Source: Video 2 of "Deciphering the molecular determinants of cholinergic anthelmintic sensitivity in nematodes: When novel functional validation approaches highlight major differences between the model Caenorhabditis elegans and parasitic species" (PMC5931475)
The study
The authors ask which acetylcholine receptor subunits matter for the response of parasitic nematodes to the drugs levamisole and pyrantel. They use frog oocytes, transgenic C. elegans and RNA interference in the sheep parasite Haemonchus contortus. For RNA interference, second-stage (L2) larvae, which feed from their surroundings, are soaked in medium containing 1 µM siRNA against a receptor subunit gene and checked by eye daily for up to 96 h.

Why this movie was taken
It is the control for a set of movies of siRNA-treated larvae filmed after 72 h. It shows H. contortus L2 larvae (Weybridge isolate) in culture medium without siRNA. No drug is mentioned. Single panel in greyscale transmitted light; no fluorescent marker is mentioned for this movie. Several larvae may be in view and can enter or leave the field. The file has 376 frames; the frame interval, scale and exact time in culture of these control larvae are not stated.

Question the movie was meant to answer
How do L2 larvae that have not received siRNA move and hold their bodies in culture medium, as a reference for the treated larvae?

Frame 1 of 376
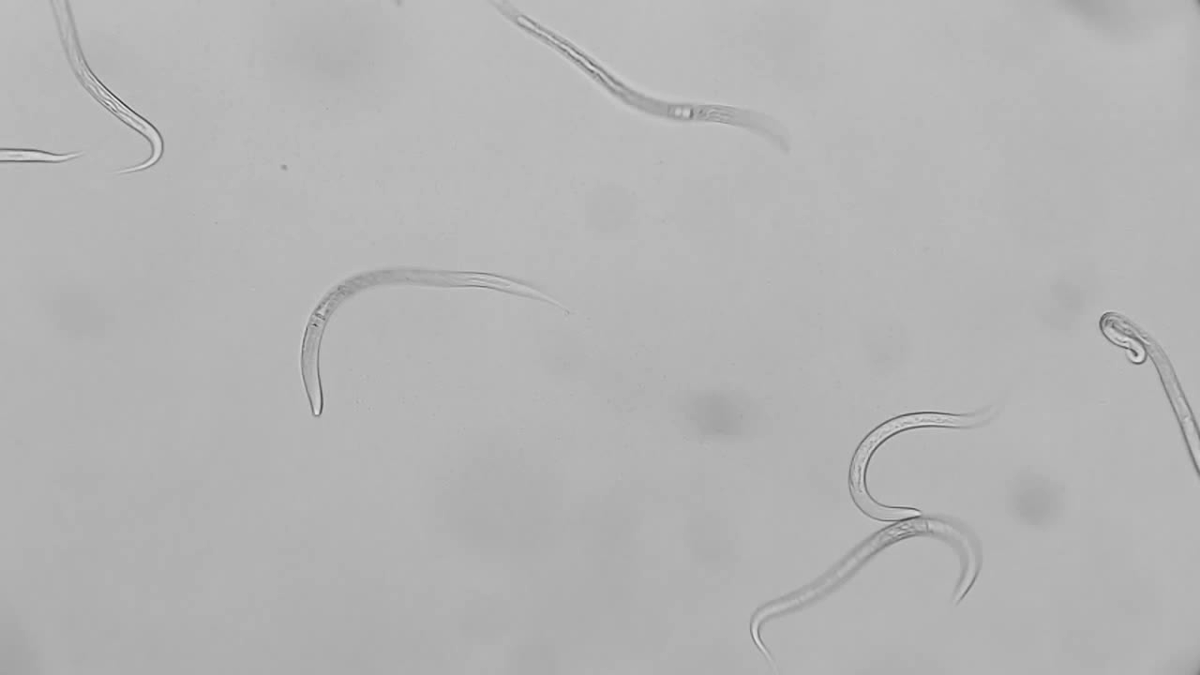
These are free-living second-stage *Haemonchus contortus* larvae in their control state, without siRNA. Each is a pressurised tube: a flexible cuticle surrounds longitudinal body-wall muscle, pharynx and gut. In nematodes generally, cholinergic motor neurons excite muscle on one side while GABA neurons relax the opposite side, and pressure against the cuticle turns this alternation into travelling bends. Acetylcholine opens receptor channels on the muscle; levamisole and pyrantel activate such channels too strongly, causing spastic paralysis. The siRNA would be taken up by soaking, perhaps partly by feeding, and lower one receptor subunit, so these larvae set the baseline for posture and swimming.

The larvae hold varied postures: one makes a deep C, its neighbour bends in opposite directions along its length, and another is only gently curved. Such differences suggest muscle contracting unequally along and across each body, rather than shared rigidity or limpness. One larva at the edge has curled one end tightly, which could be a passing deep bend or a held coil. Slender tails and granular, probably intestinal, contents look intact, and a transverse boundary in some bodies is probably the pharynx–intestine junction. Blurred stretches lie out of focus, so bending may be three-dimensional. One frame cannot show whether any larva is moving.

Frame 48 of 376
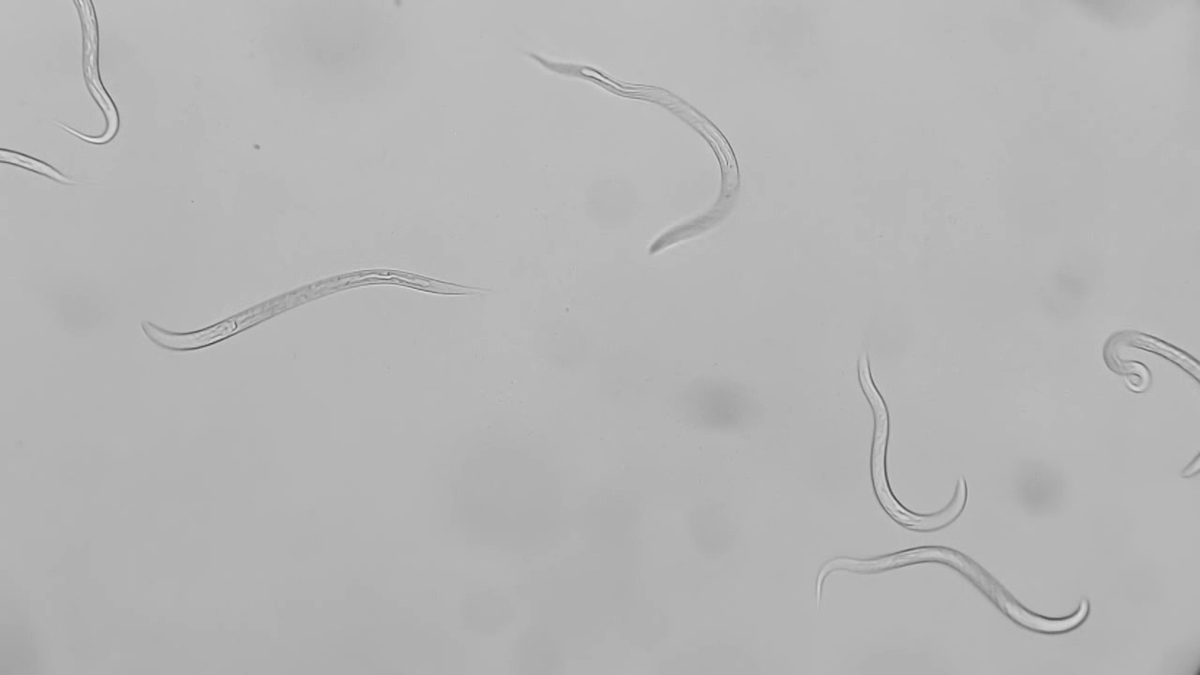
The larvae are swimming: body-wall muscle on opposite sides contracts in alternation, so bends reverse repeatedly along each flexible body. The central larva passes from C to shallow S and back for nearly two and a half cycles, each about 20 frames long, and ends up displaced with its blunter, presumably anterior, end leading. The larva above it swings its front half from side to side at a similar tempo. Such reversals need relaxation as well as contraction, so rhythmic motor output and muscle response are working here, without spastic or flaccid paralysis. Thrust comes from bends pushing on the medium, and the changing focus shows that swimming is three-dimensional.

The touching pair cross and then separate, both still bending, so they were not entangled. The curl at the edge was not just a passing bend: that larva keeps its hooked end while the rest of its body swings, perhaps from locally sustained contraction. Control larvae can therefore hold one region tightly bent, so a curl alone would not indicate an siRNA effect.

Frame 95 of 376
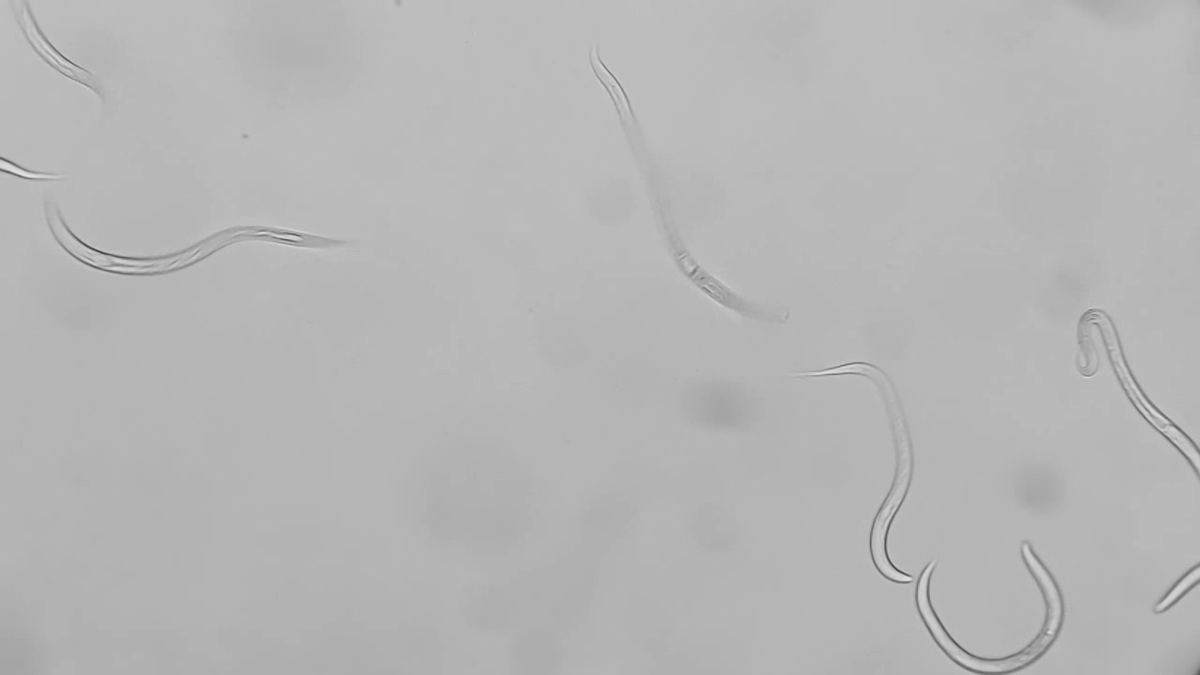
The larvae keep swimming, and one now shows how bends travel. The upper larva of the separated pair forms a deep bend near its blunt, presumably anterior, end. That bend shifts back toward the slender tail as an opposite bend starts at the front and follows it, until the front curves the original way again. Backward-moving waves push medium tailward and give forward thrust. Motor neurons are probably exciting successive muscle stretches in sequence, perhaps helped by stretch feedback as in *C. elegans*.

Tempo varies between controls. This larva takes nearly the whole interval for about one cycle, while the larva nearest the opposite side reverses its curvature several times and advances head-first by roughly a third of its length. The upper central larva mostly swings its front, with its tail fairly steady and little net progress.

The hooked larva still holds its bend while its trunk changes angle. Sustained contraction remains possible, but a local stiffness or deformity would look the same.

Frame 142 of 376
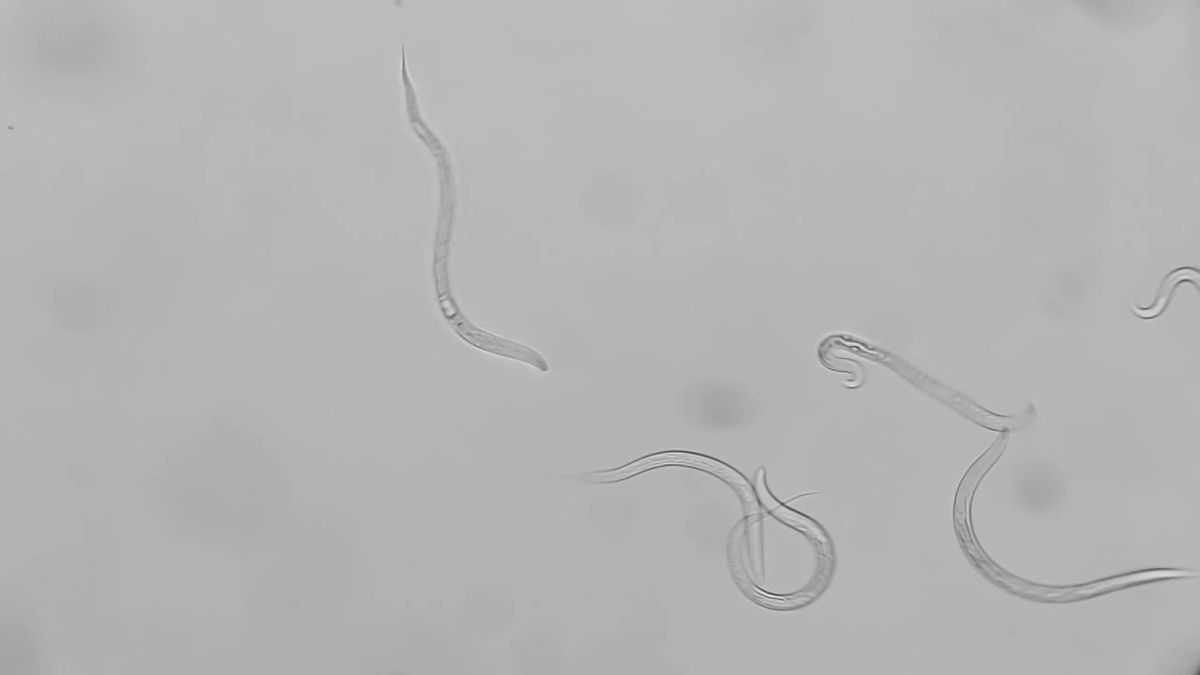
The hooked larva now shows how the motor pattern can differ along one body. The hook is probably at the tail, because the transverse boundary taken as the pharynx–intestine junction lies toward the other, freely moving end. That front end swings one way, back, straightens and swings again, while the midbody stays fairly straight. Anterior motor output and muscle relaxation therefore work, but strong bends do not visibly travel to the tail. The hook persists yet changes shape, curling more tightly before its tip opens outward, which makes a fixed deformity less likely. Sustained contraction, or muscle working against a stiff region, remains possible.

The lower larva shows the full range, passing from C to S to nearly straight and then into an almost closed loop across its neighbour. Both keep bending through this contact.

A free particle and several larvae shift together, so much of the displacement here is drift of the medium or stage. Changing curvature is the safer measure of activity.

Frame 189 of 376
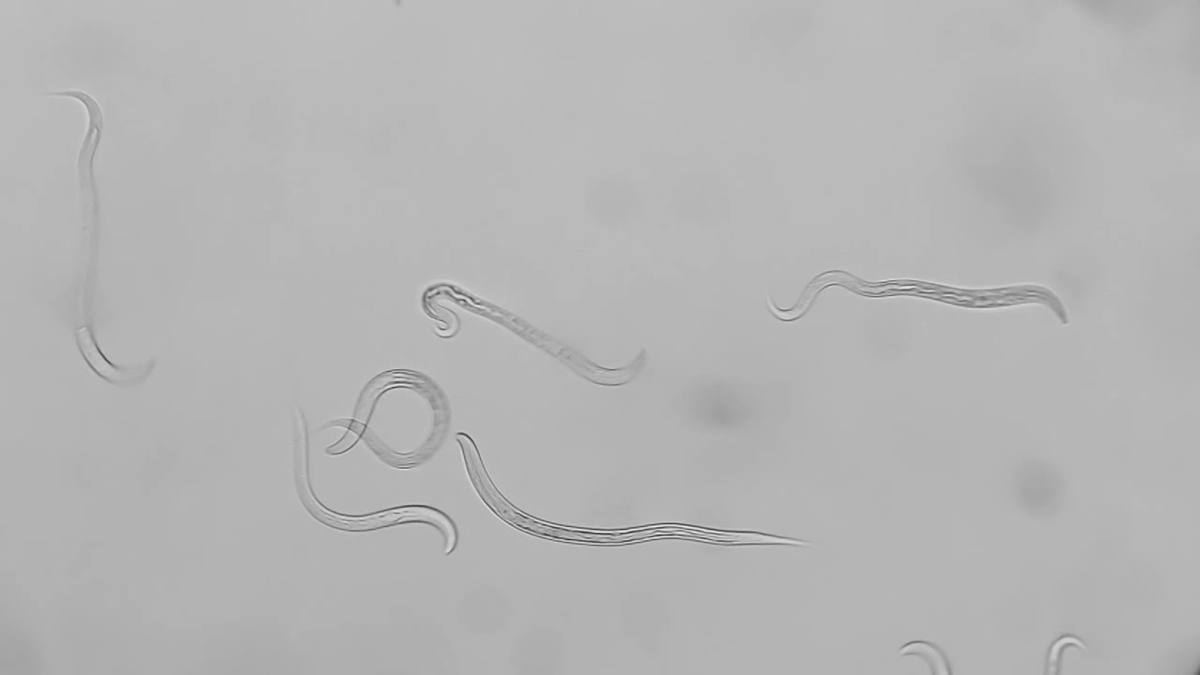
The larvae stay motile, and deep coils prove to be passing phases of their motor cycle. The looped larva unrolls into an S as its front bends the opposite way, then closes into a loop again. One side must therefore contract along most of the body and then release, which argues against spastic paralysis. The long larva beside it alternates between opposite C shapes for about two cycles, so strong bends reach well beyond its head.

A larva now fully in view keeps its slender tail in a wave-like bend while its front swings from one side to the other. Along with the hooked larva, that makes two controls with persistent posterior bends, so this posture is not unique to one individual. Quieter posterior motor output or local stiffness could explain both. In the hooked larva, the sharply visible gut ends at a boundary toward the moving end, supporting the identification of the hook as tail.

The larvae shift together by a similar distance, mostly drift rather than swimming.

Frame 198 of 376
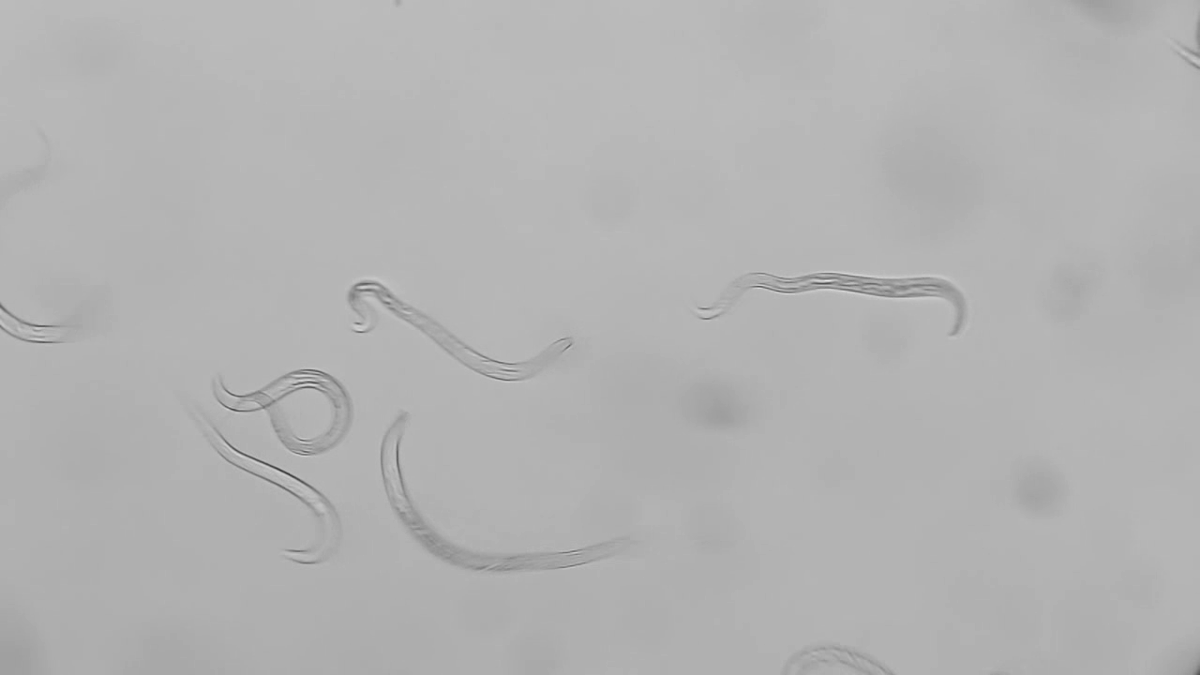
The larvae keep bending, and the long lower larva shows that a strong bend can be released and then rebuilt on the same side. Its shallow C relaxes until the body is nearly straight, the blunt front then starts to curl, and a deeper C forms quickly with no opposite C seen between. Muscle on that side probably let go and was re-excited, so its rhythm isn't strictly alternating, although an out-of-plane bend could be missed.

Its S-shaped neighbour shows a slower wave: the front bend deepens and moves back while the bend behind it shifts toward the slender tail, as expected for forward thrust. The looped larva holds its coil while its free ends swing, so contraction can be sustained in the midbody while the ends stay active.

In the hooked larva, the front bend now reaches farther into the body, so its midbody is not stiff, but the tail hook persists. The larva with a wavy tail likewise strengthens only its front bend.

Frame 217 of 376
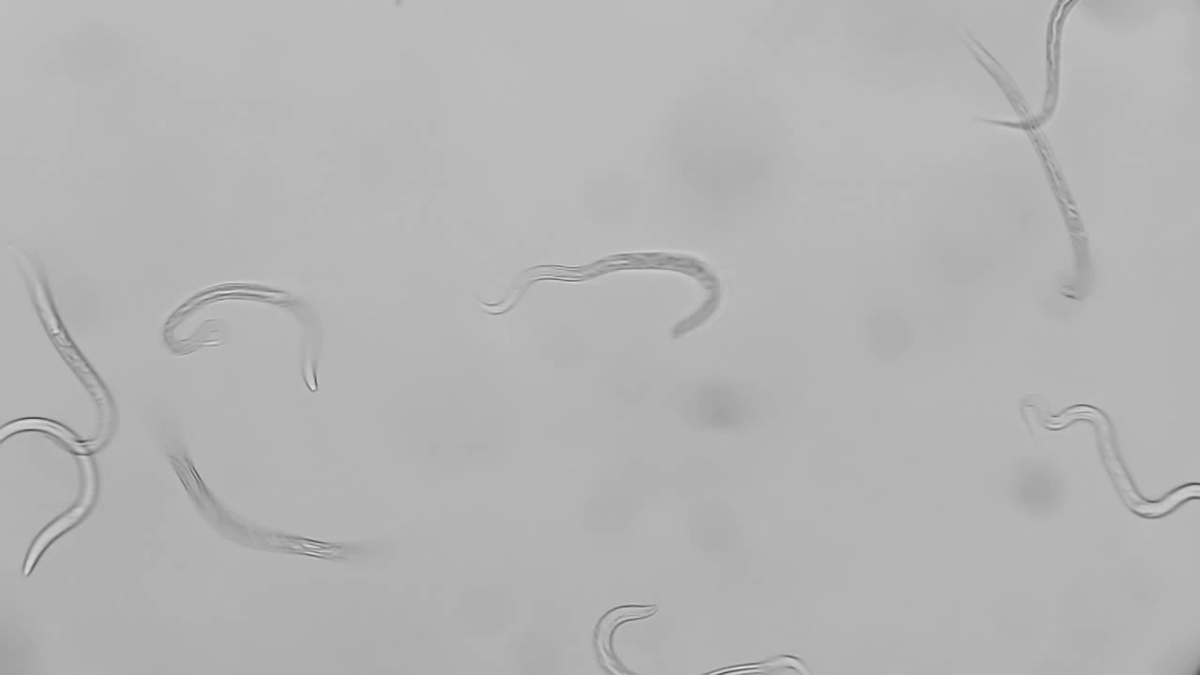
The larvae keep reversing their bends, and the long lower larva now shows the alternation missing from its last cycle. Its C opens and the front swings quickly to the opposite side, making an S with the posterior bend. The front then returns and rebuilds a deep C, which is shallower by the end. Its motor circuit can therefore alternate sides as well as repeat one, with relaxation keeping pace.

The looped larva, after holding its coil, releases it abruptly into an S and then a more open curve while crossing its neighbour. The sustained midbody contraction was thus reversible, not spastic. The release coincides with the long larva's head sweeping up to the coil, so touch might have prompted it, although its own head end had already been bending outward.

The hooked larva reverses its front bend, and this time the curve spreads through the trunk until the whole body arches toward the hooked side. The hook tightens, then blurs out of focus, so its release cannot be judged. In the wavy-tailed larva, the front bend deepens and extends back to about midbody, while the tail wave persists.

Larvae newly in view also bend; the shared displacement is mainly drift or stage motion.

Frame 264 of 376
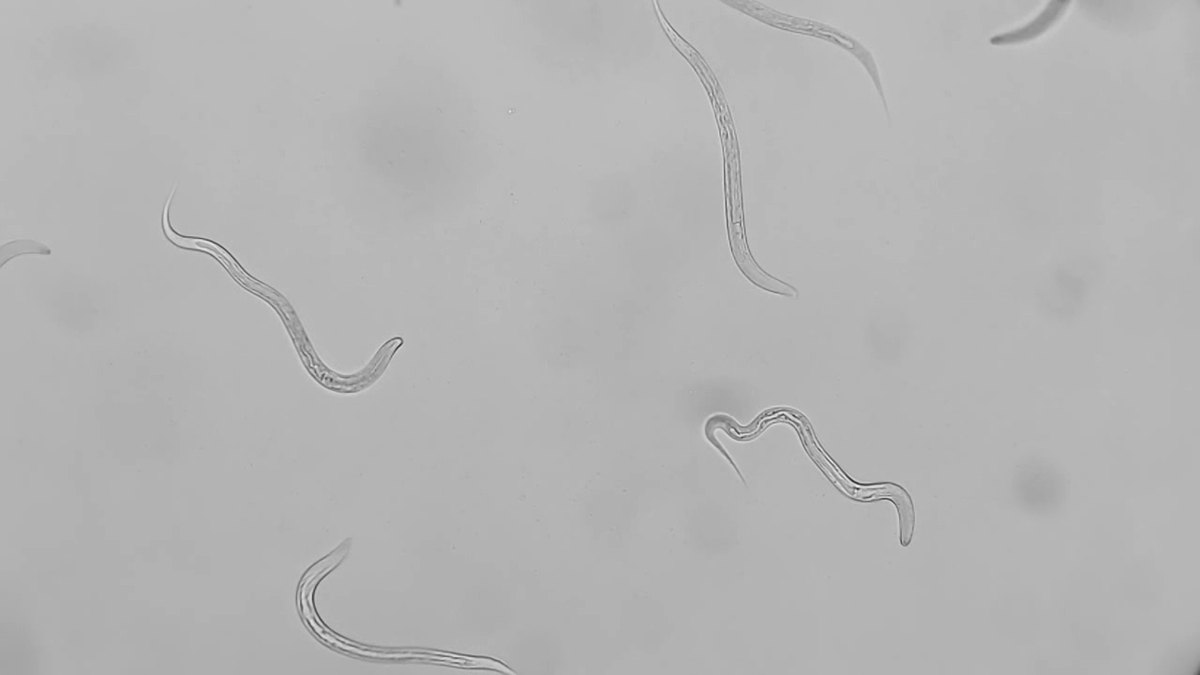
The larvae remain motile, but they bend at different tempos and along different lengths of the body. In the wavy-tailed larva the deep front bend opens, and an opposite one starts at the blunt tip and grows into a deep curve while the old bend shifts toward midbody and flattens. This slow reversal takes nearly the whole interval and fades before the tail, which stays curved. The long upper larva reverses its front several times over a fairly steady tail, and the lower larva also reverses its curl.

The hooked larva's tail comes back into focus still tightly curled while its trunk straightens and bends again, so the hook was not released with the trunk arch. The tail then drifts out of view, still curled, while the front, left at the edge, keeps reversing its bend.

A larva now fully in view flips its front bend early, then holds nearly its whole several-bend posture, with a sharply folded tail, for about 30 frames. The fastest swimmer earlier completed a full cycle in about 20, so this is a standstill rather than a gap between two bends. Sustained muscle tone with low rhythmic drive probably explains it, though local stiffness could contribute at the tail. Persistent posterior bends and standstills are therefore part of the control range.

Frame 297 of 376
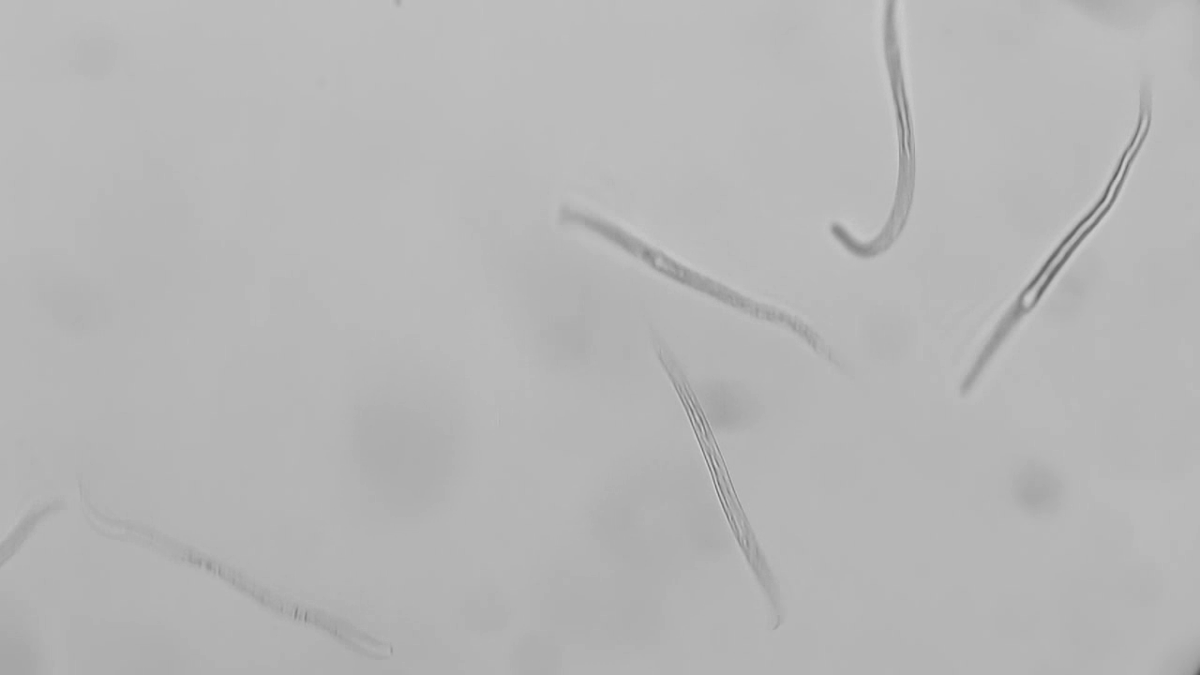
The larvae keep swimming, and the long upper one now sends a strong bend through most of its body. Its front swings across to the opposite side, the curve grows into a C reaching far toward the tail, then the front reverses while the C persists behind it as an S. The bend then fades until the body is nearly straight. Its earlier steady tail was therefore not rigid: posterior muscle was probably just weakly recruited.

Several larvae end nearly straight, including two newly in view that arched moments before. Given those bends, this is probably a passing phase between contractions, not flaccid paralysis; blurred ends around sharper midbodies mean some bending may be out of plane. Another newcomer is tightening its front into a J, so the larvae are not synchronised.

The wavy-tailed larva opens its front bend and its tail wave looks shallower, though blur limits that reading. The sharply folded larva keeps nearly its whole posture, not just its tail fold, until it blurs and drifts out. By then it has stood still for about 50 frames, roughly two cycles of the faster swimmers, so its release remains untested. This is the closest any control comes to a spastic hold, though its earlier head flip shows that its front muscle could still switch sides.

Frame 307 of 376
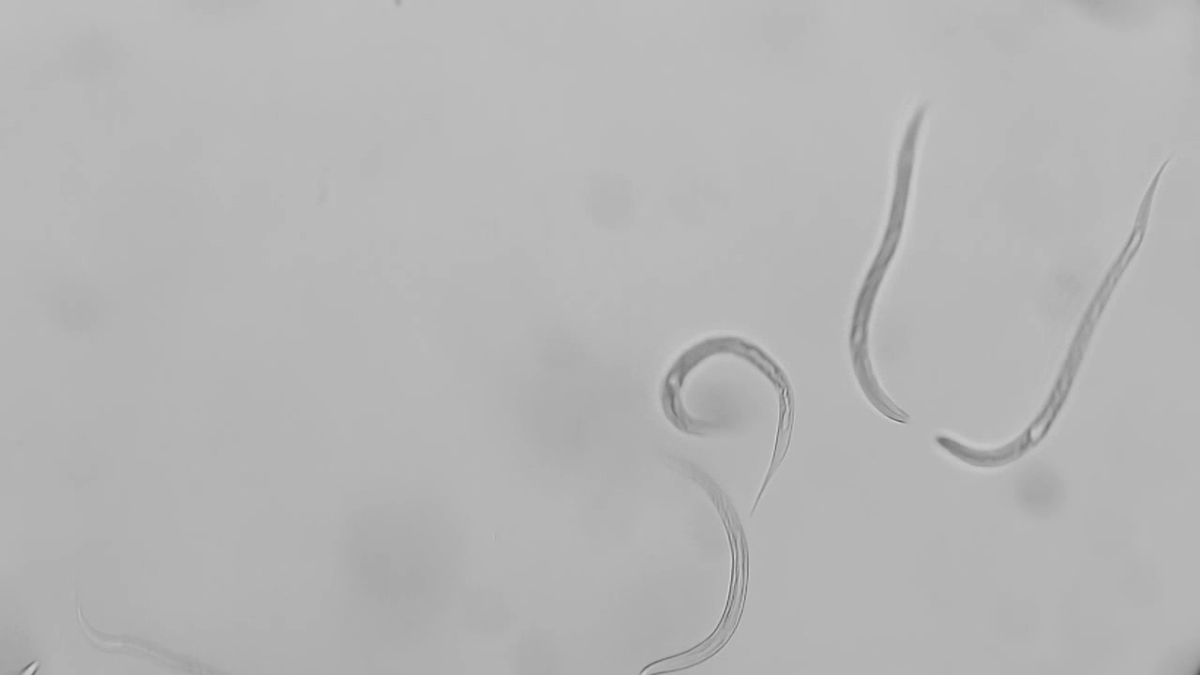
The larvae that looked straight have started new bends, so their straightness was a pause between contractions, not flaccid paralysis. In the upper central larva the bend starts at the blunt front tip and spreads tailward until nearly the whole body forms a loop. Muscle on one side was therefore probably recruited progressively from the head back, while the opposite side relaxed enough to lengthen. The larva nearest the edge does the same less strongly: its front curls, the bend extends back past the pharynx–intestine boundary, and the posterior becomes straighter. The lower central larva, the long one whose bend had just faded, curls first at its front and then builds a C through the trunk as its head leaves view.

The J-shaped newcomer shows the opposite phase. Its front opens slowly, swings quickly to nearly straight, then curves to the other side, giving a shallow S. Contraction thus switches sides within this short interval, with no sign of spastic hold. The blurred larva drifting out bends little, but its activity cannot be judged.

